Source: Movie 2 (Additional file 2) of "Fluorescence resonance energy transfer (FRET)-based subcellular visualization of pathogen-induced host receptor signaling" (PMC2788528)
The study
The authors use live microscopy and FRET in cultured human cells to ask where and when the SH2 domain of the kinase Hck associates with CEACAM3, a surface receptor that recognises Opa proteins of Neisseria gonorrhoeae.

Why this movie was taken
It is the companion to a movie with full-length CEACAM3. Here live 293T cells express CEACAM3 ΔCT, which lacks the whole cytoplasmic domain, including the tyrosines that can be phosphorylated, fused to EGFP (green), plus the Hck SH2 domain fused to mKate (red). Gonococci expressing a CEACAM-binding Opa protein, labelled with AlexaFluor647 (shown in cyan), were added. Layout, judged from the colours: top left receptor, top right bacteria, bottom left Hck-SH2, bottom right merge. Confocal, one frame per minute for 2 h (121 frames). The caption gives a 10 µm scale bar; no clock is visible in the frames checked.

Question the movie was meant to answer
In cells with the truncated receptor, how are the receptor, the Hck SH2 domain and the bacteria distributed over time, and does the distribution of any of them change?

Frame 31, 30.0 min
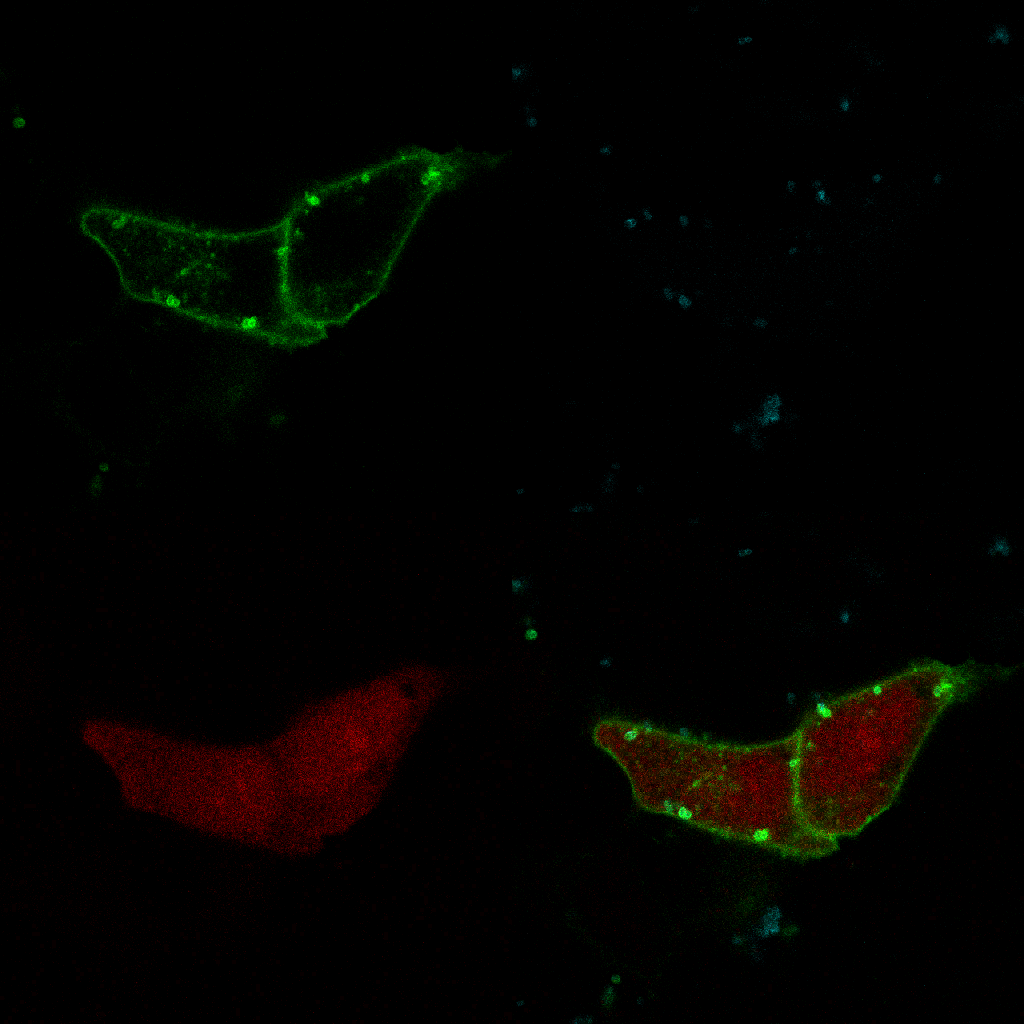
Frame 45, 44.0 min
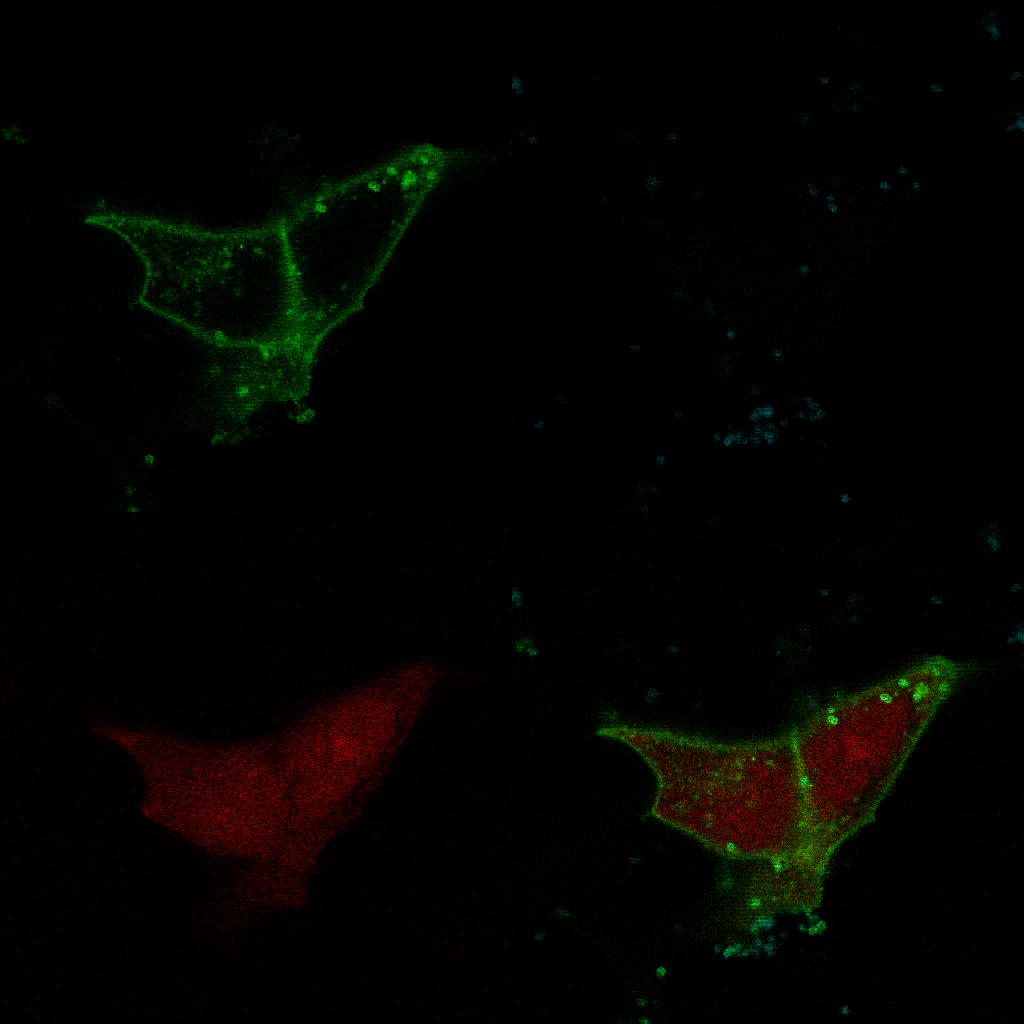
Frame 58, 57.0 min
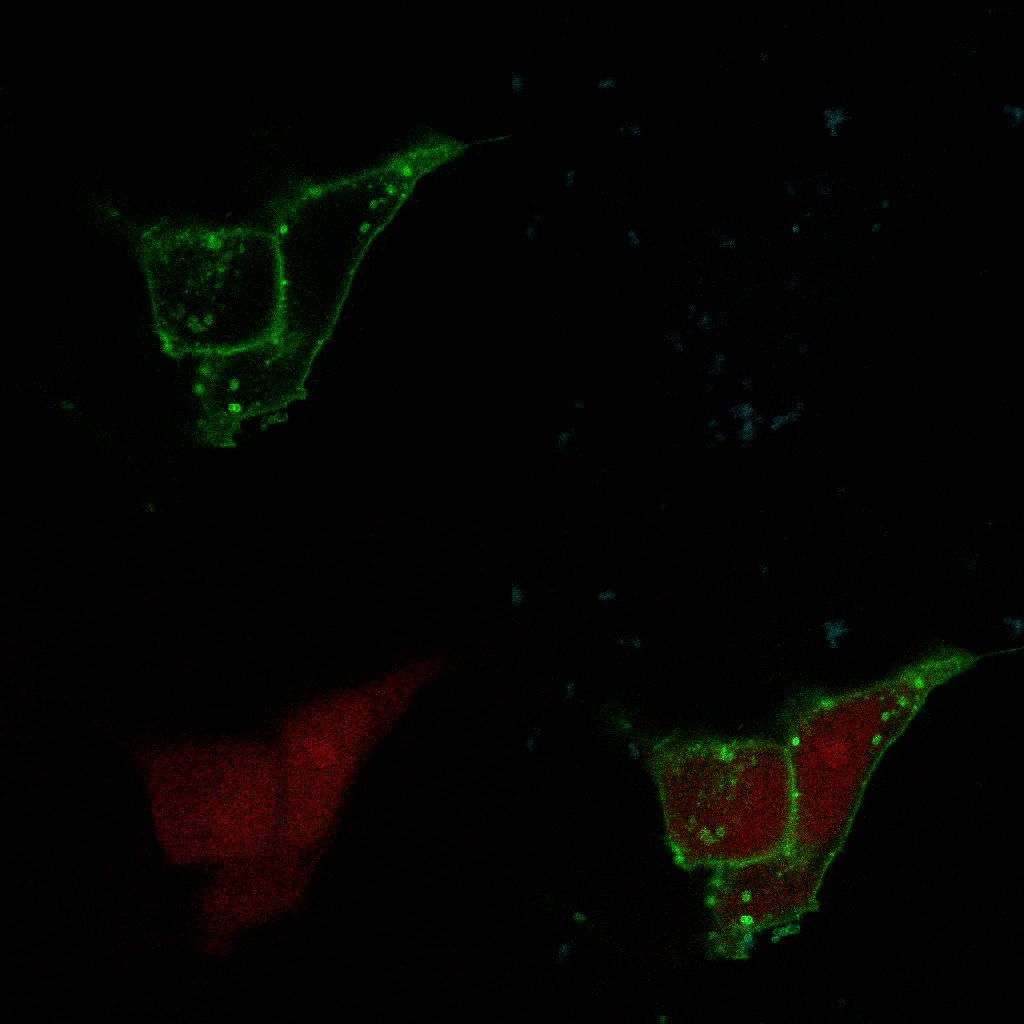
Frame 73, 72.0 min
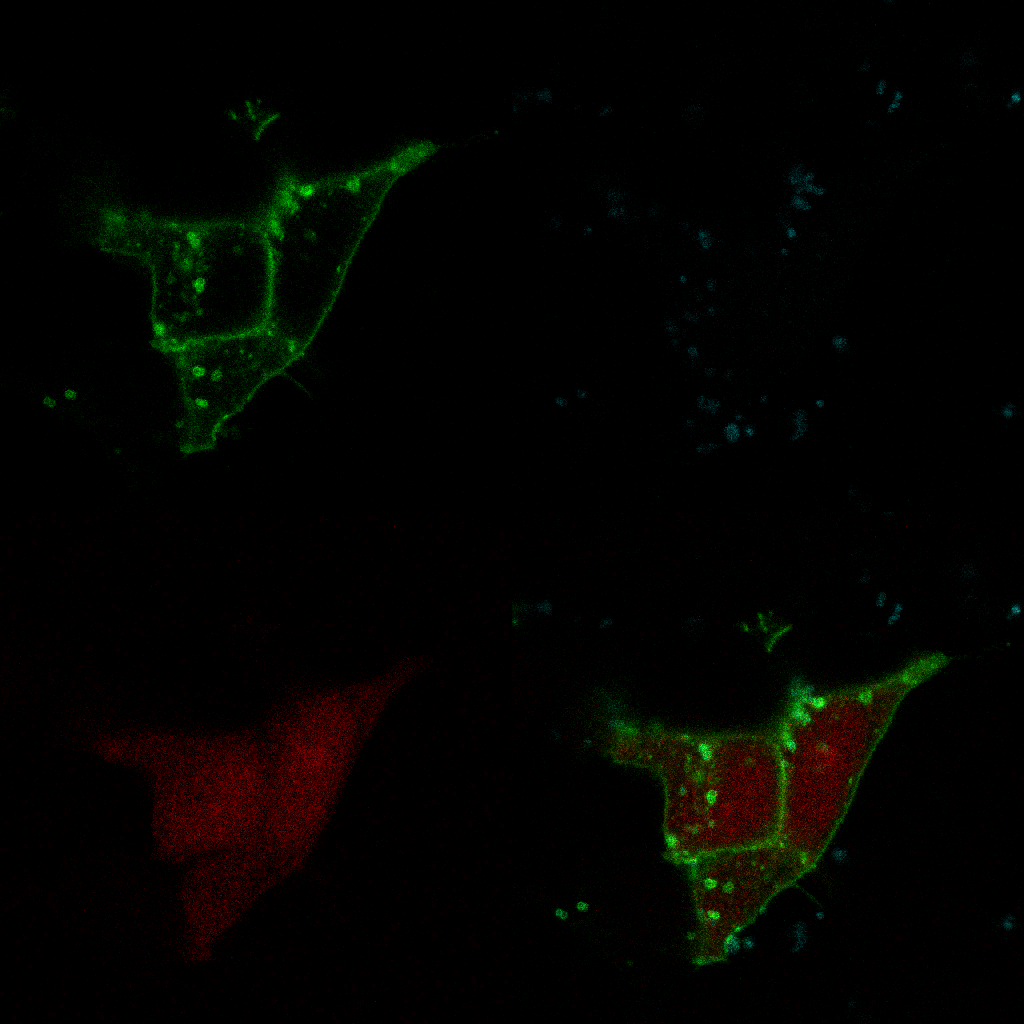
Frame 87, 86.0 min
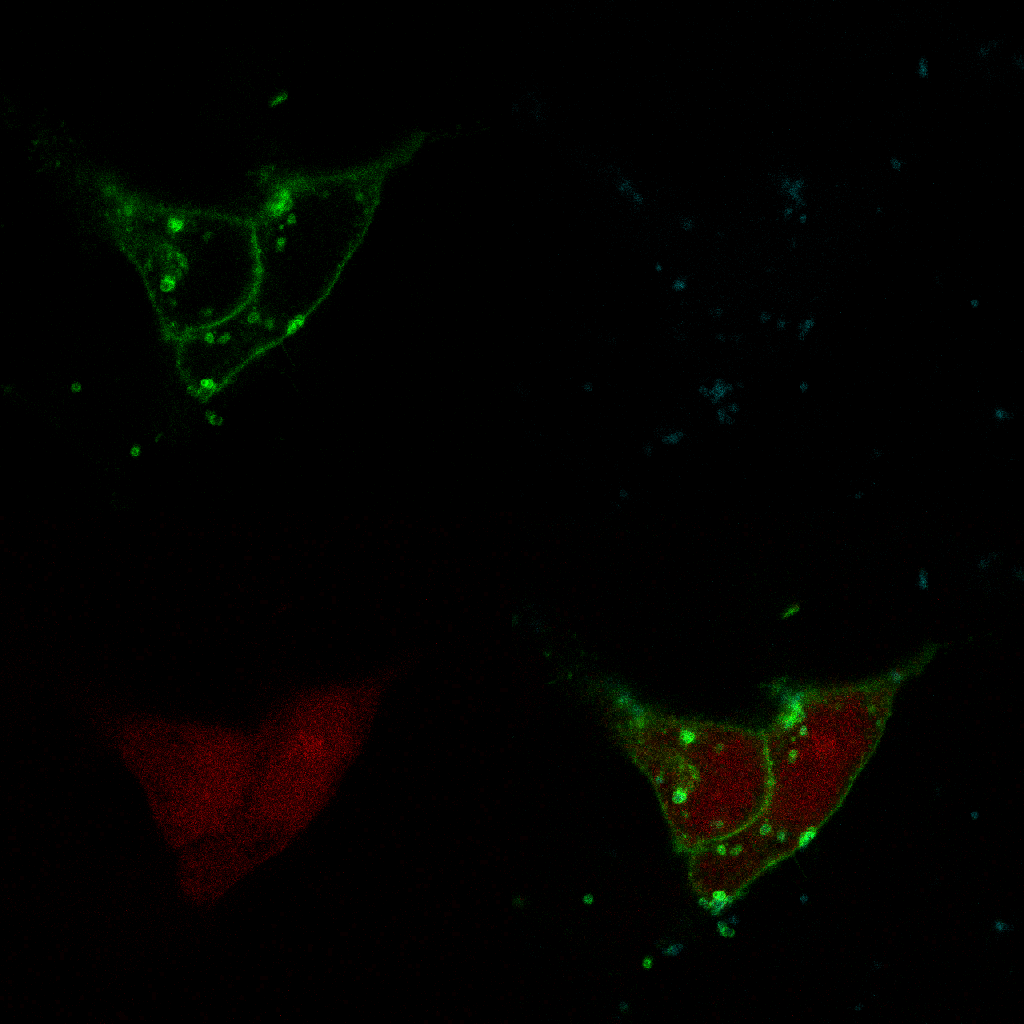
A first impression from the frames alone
Receptor-bearing arcs recur beyond the cells and step outward, possibly marking the ruffling edge of an unseen lamella. Seen: CEACAM3 ΔCT strands and arcs without clear bacterial signal recur beyond the notch at 17-24, 34-37, 58-72, 78, 86-89 and 92-106 min. They change shape between frames (patch, arc, V, rod, S-curve). Their position moves irregularly but mostly away from the cells, ending more than a cell width from where it began. Similar curved strands appear beyond the left free end at 75-92 min. Inference: these are upright ruffles at the leading edge of a thin lamella below the focal plane, which cross the plane only where they stand up. If so, the sharp outline is not the true cell boundary, bacteria 'outside' may sit on lamella, and apparent compaction could coincide with basal spreading. Free membrane fragments or a third cell are alternatives.

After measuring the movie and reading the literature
Membrane ruffles reveal a faint advancing cell edge
In one pair of infected cells, short bright arcs that keep appearing outside the cells are best read as folds of membrane on a thin, nearly invisible sheet that is pushed out ahead of the cell body.

Tests that would settle this are missing: z-planes, an actin marker, an inhibitor and an uninfected control. What follows concerns one site on one cell pair.

A migrating cell often pushes out a sheet much thinner than its body. A confocal section through the body misses most of it and records the parts that stand up. This movie probably shows that.

The arcs are real. Above the notch, 53 bacteria-poor strands occur in 44 of 121 frames, with shapes that change within a minute. Their position moves outward (rho -0.96), and over the whole movie their lead over the body edge grows. The growth is uneven: 27 of 43 steps are outward, and the lead is flat between 57 and 89 min. By the bar of Fig 1b the travel is about 30 µm, ending when a strand reaches the top of the field.

Two measurements support a cell sheet. First, where strands appear, receptor haze is present in neighbouring strand-free frames, above background at equal distance from the body for 53 of 53. Averages show it joined to the notch, and its limit moves out with the strands. Second, the strands contain soluble red SH2 probe: 51 of 53 are redder than the same pixels at strand-free times. Bleed-through is unlikely, since 36 of 52 exceed the 95th percentile of red in equally green bacteria-positive spots; 16 do not. Debris or coated bacteria explain this poorly, and bacterial signal on strands is at chance. Late in the movie the upper edge of the body also moves the same way, one event.

Seen, then, are strands, haze, cytoplasm and outward movement. Inferred are that the haze is a basal sheet, that the strands are actin-driven folds, and which cell owns them. A process from another cell is not excluded. That outside bacteria sit on lamella is untested at the strands; at lower left it is plausible. Body area falls during the advance, but focus change could do that.

The full-length receptor movie repeats this weakly: four strands on a faint patch beyond a tip, without red. Infection cannot be credited.

All four figures were viewed; Fig 1b shows this pair at about 30 min, when no strands are visible. The passages read do not mention the strands. Ruffles that form and cycle at a leading edge within a minute are well described. What is left is a warning that the sharp outline in this movie is probably not the whole cell.

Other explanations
A third, co-expressing cell or process from another cell below the plane (about 8%): for, weakly expressing neighbours exist at lower left, and the section cannot show where the haze ends. Against, the haze runs into the notch, and no separate red body appears in the zone.

Filopodia, retraction fibres or a branching process without a sheet (about 6%): some rods fit; broad patches, arcs, V shapes and one patch rim do not. WT filopodia are straight spikes on the body.

Detached membrane fragments or debris (about 3%): for, shapes change completely each minute. Against, recurrence at one advancing site, haze under 53 of 53, and red in 51 of 53 above the same pixels at other times.

Receptor-coated bacteria (about 1%): against, bacterial signal at chance.

Drift or focus drift as the cause of the outward trend: the lead over the red edge grows over the whole movie (+0.87), so stage drift is excluded. Focus change could alter how often strands cross the plane and how far the haze is seen, and is not excluded for those.

Infection- or Opa-induced ruffling is a question of cause and is untestable here. The strands carry no bacteria and occur with a tail-less receptor, so ordinary migration is the simpler view.

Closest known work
Nearest: PMC11507850 (opened by search words), a review. Linear ruffles form at or near the leading edge within about 1 min, cycle through formation and disassembly and fold back; confocal imaging at 1 min intervals is described. Same: timing, site and shape. Left as new: only that this CEACAM3 movie contains such an edge outside its sharp outline.

PMC8042924 (opened by search words): volumetric imaging of sheet-like Rac1 ruffles in RPE-1 cells, curved lines from the top. Same geometry; differs: dorsal and optogenetic.

PMC3308951 (opened by search words): CEACAM3 drives lamellipodial protrusions through Nck and WAVE; Nck binds only the receptor with a tail. Differs: ours occur without the tail and away from bacteria.

PMC3386982 (opened by search words): tail-less CEACAM1 still gives PI(3,4,5)P and uptake. Not CEACAM3, and no migrating ruffles in the passages read.

PMC2830936 (abstract only): GFP-R-Ras in Cos-7 ruffles. PMC3817791 (abstract only): ruffles and lamellipodia accompany migration.

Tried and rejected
A first detector counted near-body haze as strands (78 frames; lead over the notch rho 0.23) and was replaced by a body mask with an edge margin. My earlier haze controls were partly taken at shifted heights, so they were replaced by distance-matched and strand-free-time controls. Earlier lead trend (+0.70, one value per strand) was replaced by one value per frame, with epochs. Bleed-through and bacterial coating were tested and not supported. The WT movie was tested for red in far strands: none. Scale comes from Fig 1b; no bar was found in the frame checked.

